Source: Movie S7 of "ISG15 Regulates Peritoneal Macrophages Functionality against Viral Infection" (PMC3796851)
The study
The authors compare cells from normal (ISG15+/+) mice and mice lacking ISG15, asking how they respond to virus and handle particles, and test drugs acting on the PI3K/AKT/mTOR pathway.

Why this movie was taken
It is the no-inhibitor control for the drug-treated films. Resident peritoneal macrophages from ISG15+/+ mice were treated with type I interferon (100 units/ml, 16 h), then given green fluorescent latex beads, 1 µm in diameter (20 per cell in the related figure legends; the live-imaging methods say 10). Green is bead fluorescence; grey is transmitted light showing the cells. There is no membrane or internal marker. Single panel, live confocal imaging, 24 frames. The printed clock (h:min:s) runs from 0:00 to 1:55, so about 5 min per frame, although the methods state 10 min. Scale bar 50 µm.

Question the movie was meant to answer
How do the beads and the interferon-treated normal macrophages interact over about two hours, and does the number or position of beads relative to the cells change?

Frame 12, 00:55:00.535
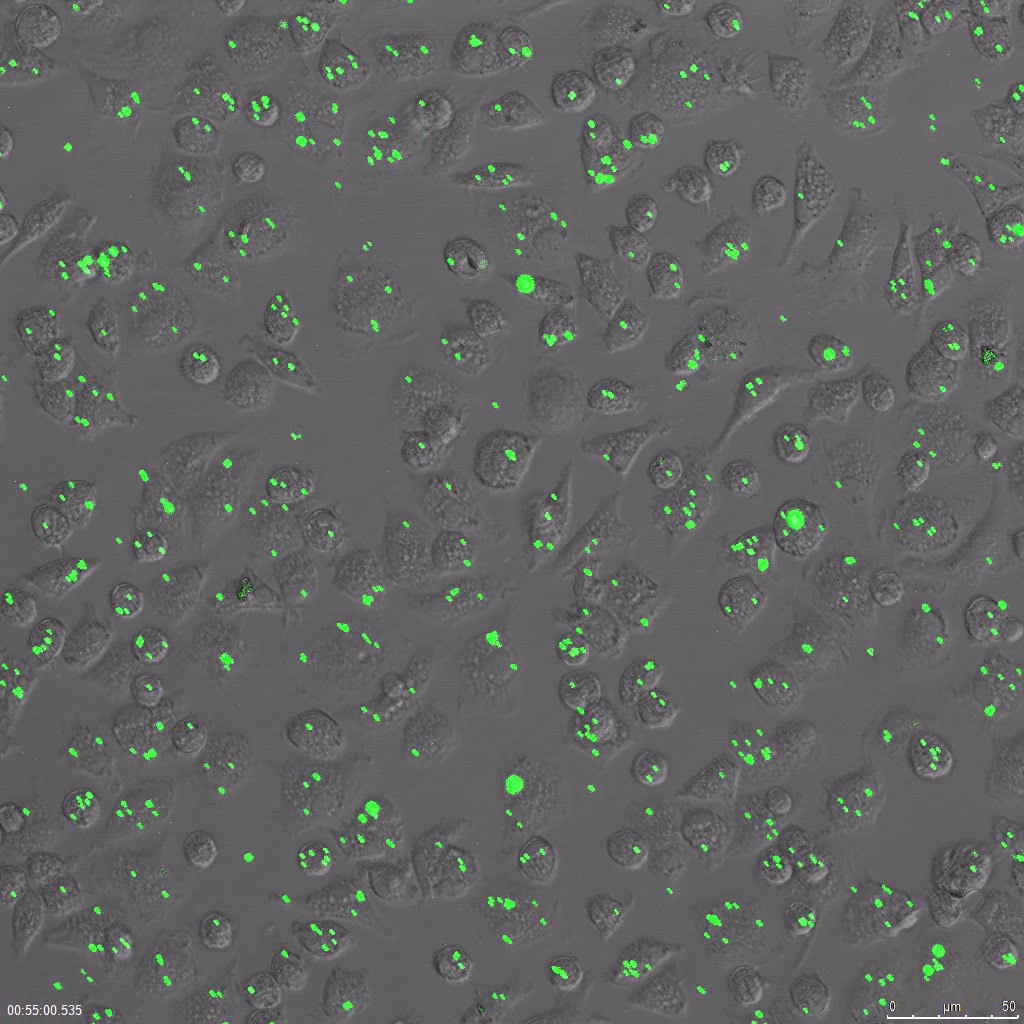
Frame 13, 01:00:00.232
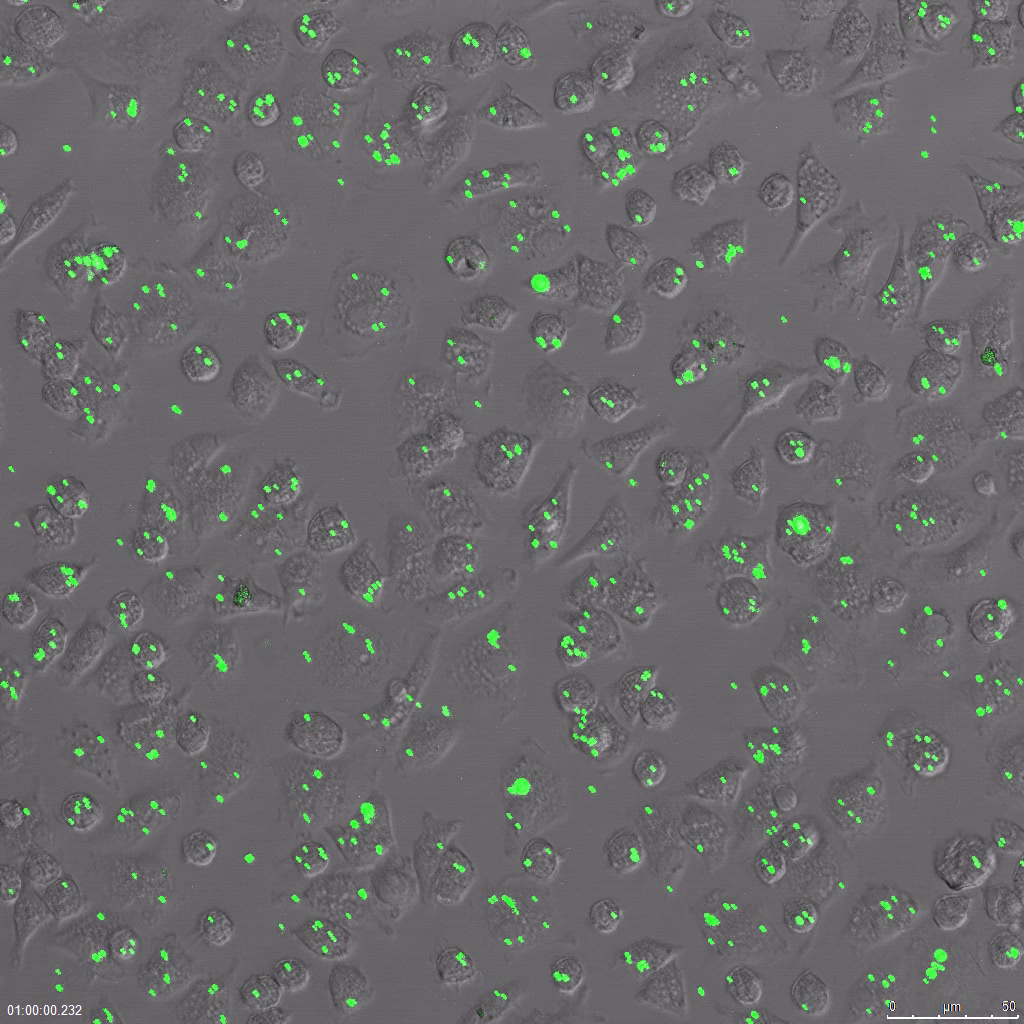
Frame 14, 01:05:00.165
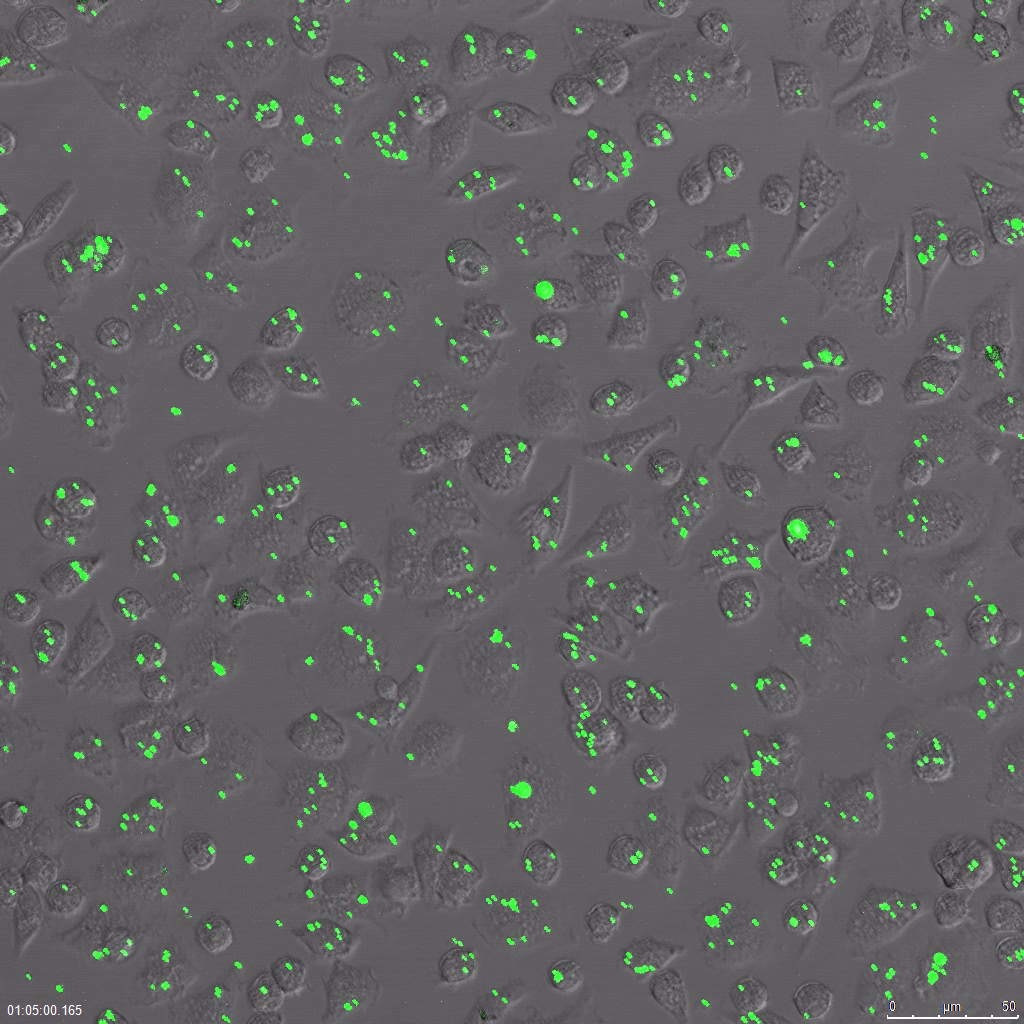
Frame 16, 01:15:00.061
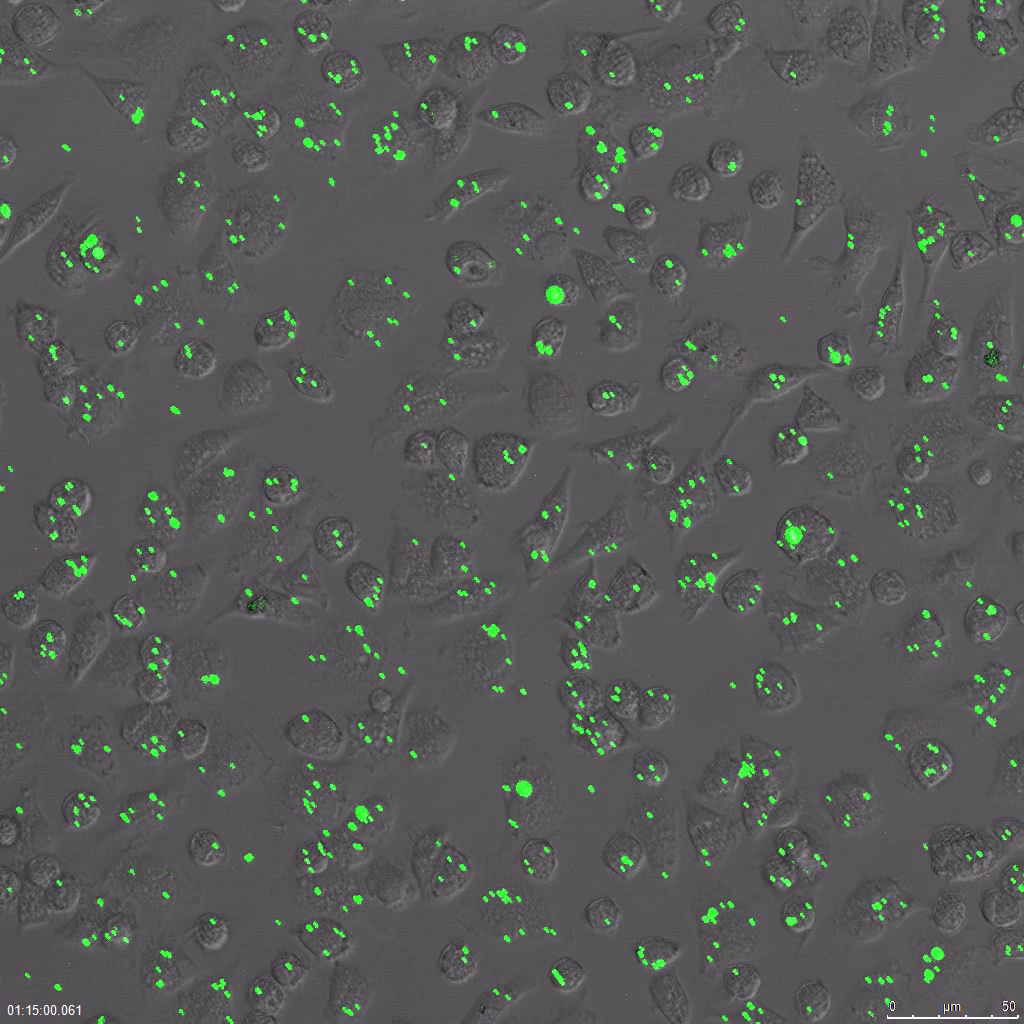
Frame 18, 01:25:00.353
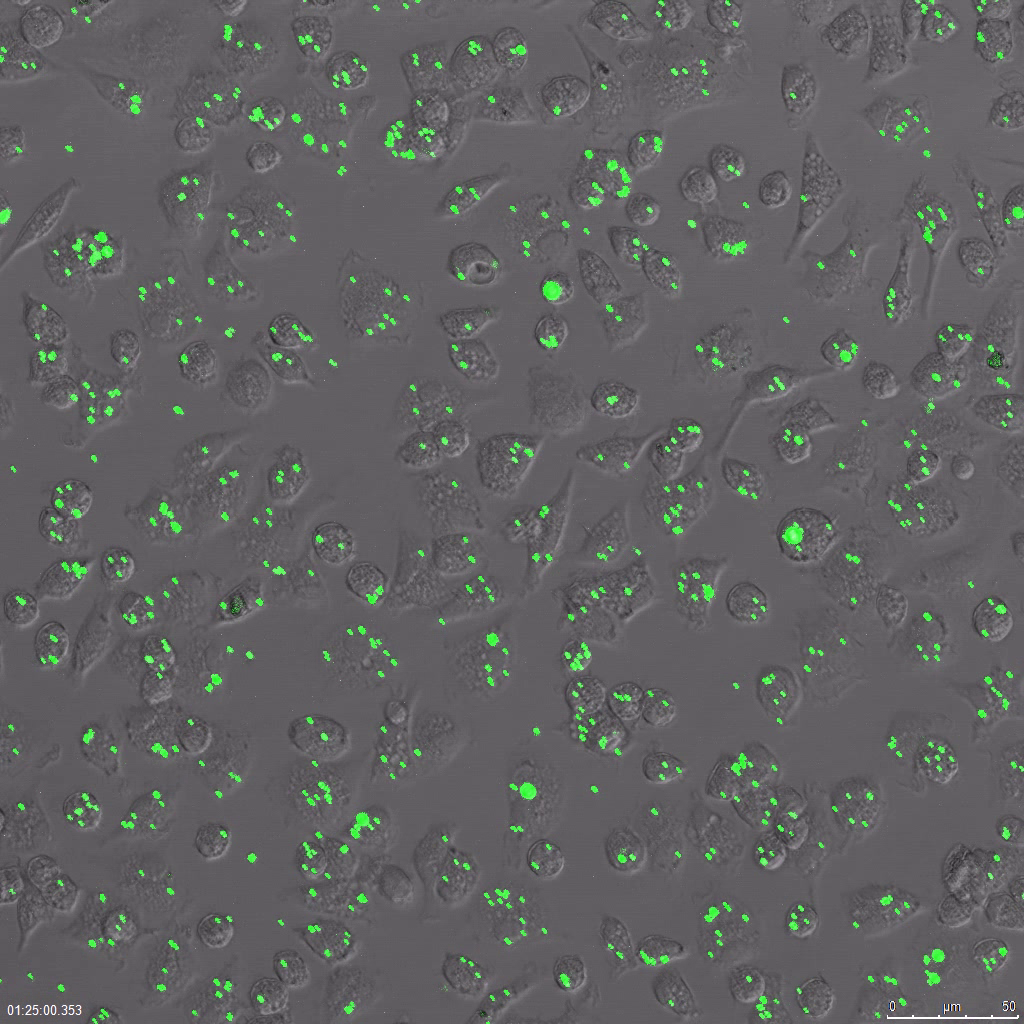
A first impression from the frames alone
Bead-free hollow with a dark granular body opens and keeps growing in one macrophage. Frames: a flat cell rounds up around a dark cleft at 0:50. By 1:05 this is a round hollow about 9 µm across, and by 1:50 it is about 11-12 µm, with a dark granular body inside and beads only at its rim. I see no second cell with this structure. Known: macrophages make macropinosomes, and failed fusion or fission, or swelling of late endosomes, leaves large vacuoles; disturbed PIKfyve activity is one known cause. Inference: in this drug-free control a persistent, growing vacuole may be unlabelled prey (a dead cell or debris) taken up in competition with beads, or an endolysosomal swelling in an interferon-treated cell. The slow growth over about 50 min after opening is unlike a shrinking macropinosome. A deep surface fold or a ring-shaped cell remains possible.

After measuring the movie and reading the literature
Clear pocket swells around debris in one macrophage
In one interferon-treated mouse macrophage, as the cell rounds up, a clear pocket opens around a dark particle and widens from about 7.5 to 10 micrometres in 40 minutes; whether it is a sealed, fluid-filled compartment was not tested.

The tests that would identify this structure (z-stack, membrane dye, fluid tracer, compartment marker, DNA and viability stains) are not in the movie. What follows is one growing hollow in one cell.

Macrophages usually hold small swallowed particles in tight compartments. Here a flat, lightly loaded cell shows a dark slit at 0:50, then rounds sharply, its outline falling from 319 to about 150 µm2. By 1:05 a round clear space surrounds a dark body. It widens from 7.5 to 10.2 µm by 1:45-1:50 and measures 9.4 µm at 1:55. A fit that does not assume the shading also rises, less smoothly, and also drops in the last frame. The observation is therefore confirmed up to 1:50, with diameters about 1 µm below the first reader's in the main fit.

The shading of the hollow is opposite to that of cell surfaces, in 6 of 6 frames against 5 of 5 control cells. That suggests lower optical density than cytoplasm. Texture is mixed evidence: smoother than cytoplasm only late, as rough or rougher at 1:05-1:15 and 1:30, and never as smooth as medium. Cell and hollow gain similar area from 1:10 to 1:45 (38 and 34 µm2), but not over 1:05-1:50 (78 and 38), so this does not show fluid arriving from outside.

A plate of similar size was in the cell at 0:15, in one frame only. The debris may thus have been inside before the hollow opened. No uptake was seen, so competition with beads has no support here; the nature of the debris is unknown.

I prefer, at about 50%, a debris-holding compartment that became spacious. An open fold, a dying-cell blister, a nucleus or a macropinosome-derived vacuole share the rest.

The first reader saw no second such cell. The adjacent flat cell has a small pocket with a dark body that fades and returns, and one LPS cell has a stable one. No second growing giant hollow was seen in the frames surveyed from five movies, but my detector failed on the known case. Rarity and interferon dependence are untested.

The passages and Figures 6 and 8 of the source paper that I examined do not mention it; Figure 7 and S1-S5 were not opened. The nearest opened paper shows mycobacterial phagosomes in mouse macrophages becoming spacious through endosome fusion under interferon-gamma. What is left as new is a single unlabelled example, so I score it low.

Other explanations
1. Deep fold, cup or ring-shaped cell open to the medium, about 18%. For: starts as a slit as the cell rounds; no z-stack. Against: rim looks closed for 50 min and the body stays inside.
2. Blister or ballooning of a dying cell, about 13%. For: rounding, position at the edge, cell stays round. Against: remaining cytoplasm keeps granularity and a roughly constant area. No viability test.
3. Nucleus made visible by rounding, with nucleolus or condensed chromatin as the body, about 10%. For: a neighbour's nucleus is roughly 10 µm by eye; early texture like cytoplasm. Against: slit onset, growth, flat mobile body.
4. Macropinosome fusion or PIKfyve-like swelling with the body incidental, about 9%. For: no membrane marker to exclude it. Against: a single vacuole; no widespread vacuolation in the one frame surveyed whole.
Focus or display artefact as the whole cause is unlikely, since neighbours do not change likewise; focus may explain the final dip.

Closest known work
Nearest, PMC5432432 (opened at passages): mouse macrophage phagosomes become spacious by repeated fusion with Rab20 endosomes, stimulated by interferon-gamma. Same: macrophage, live imaging, cargo in an enlarging compartment. Differs: mycobacteria, interferon-gamma or Rab20 expression. Left as new: only one unlabelled example alongside rounding, with unknown cargo.
PMC13143211 (opened at passages): macropinosomes fuse with phagosomes, needing PIKfyve; Dictyostelium.
PMC11542918 (opened at passages): detached epithelial cells form one giant vacuole after actin disruption, from about 2 h; no cargo, drug-dependent, not seen in cells of the other tissues they tested.
PMC4329815 (opened at passages): review of large macropinosome-derived vacuoles.
PMC5586347 (opened at passages): red-cell phagosome markers in peritoneal macrophages; no swelling in the passages read.
PMC3335809 (not opened, abstract): Rab20 on RAW264 phagosomes.

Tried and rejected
- Template search for reversed-relief discs, 11 main and 6 rapamycin frames: at least 200 hits per frame; the known case ranked 4th-200th or was missed. Rejected as detector, no null drawn.
- Dark-plate counter: target found at 0:55 and 1:00 plus one cell-edge false hit; missed at 0:15 and 1:55. No frequency claimed.
- Rapamycin candidate: stable round disc or small cell beside or over a flat cell, relief not visibly reversed; not a hollow.
- LPS candidate: stable pocket with a body, different optics; not a repeat of growth.
- Wortmannin movie: focused differently, absence not testable.
- Withdrawn on re-check: equal area gain as evidence of fluid from outside (window-dependent).

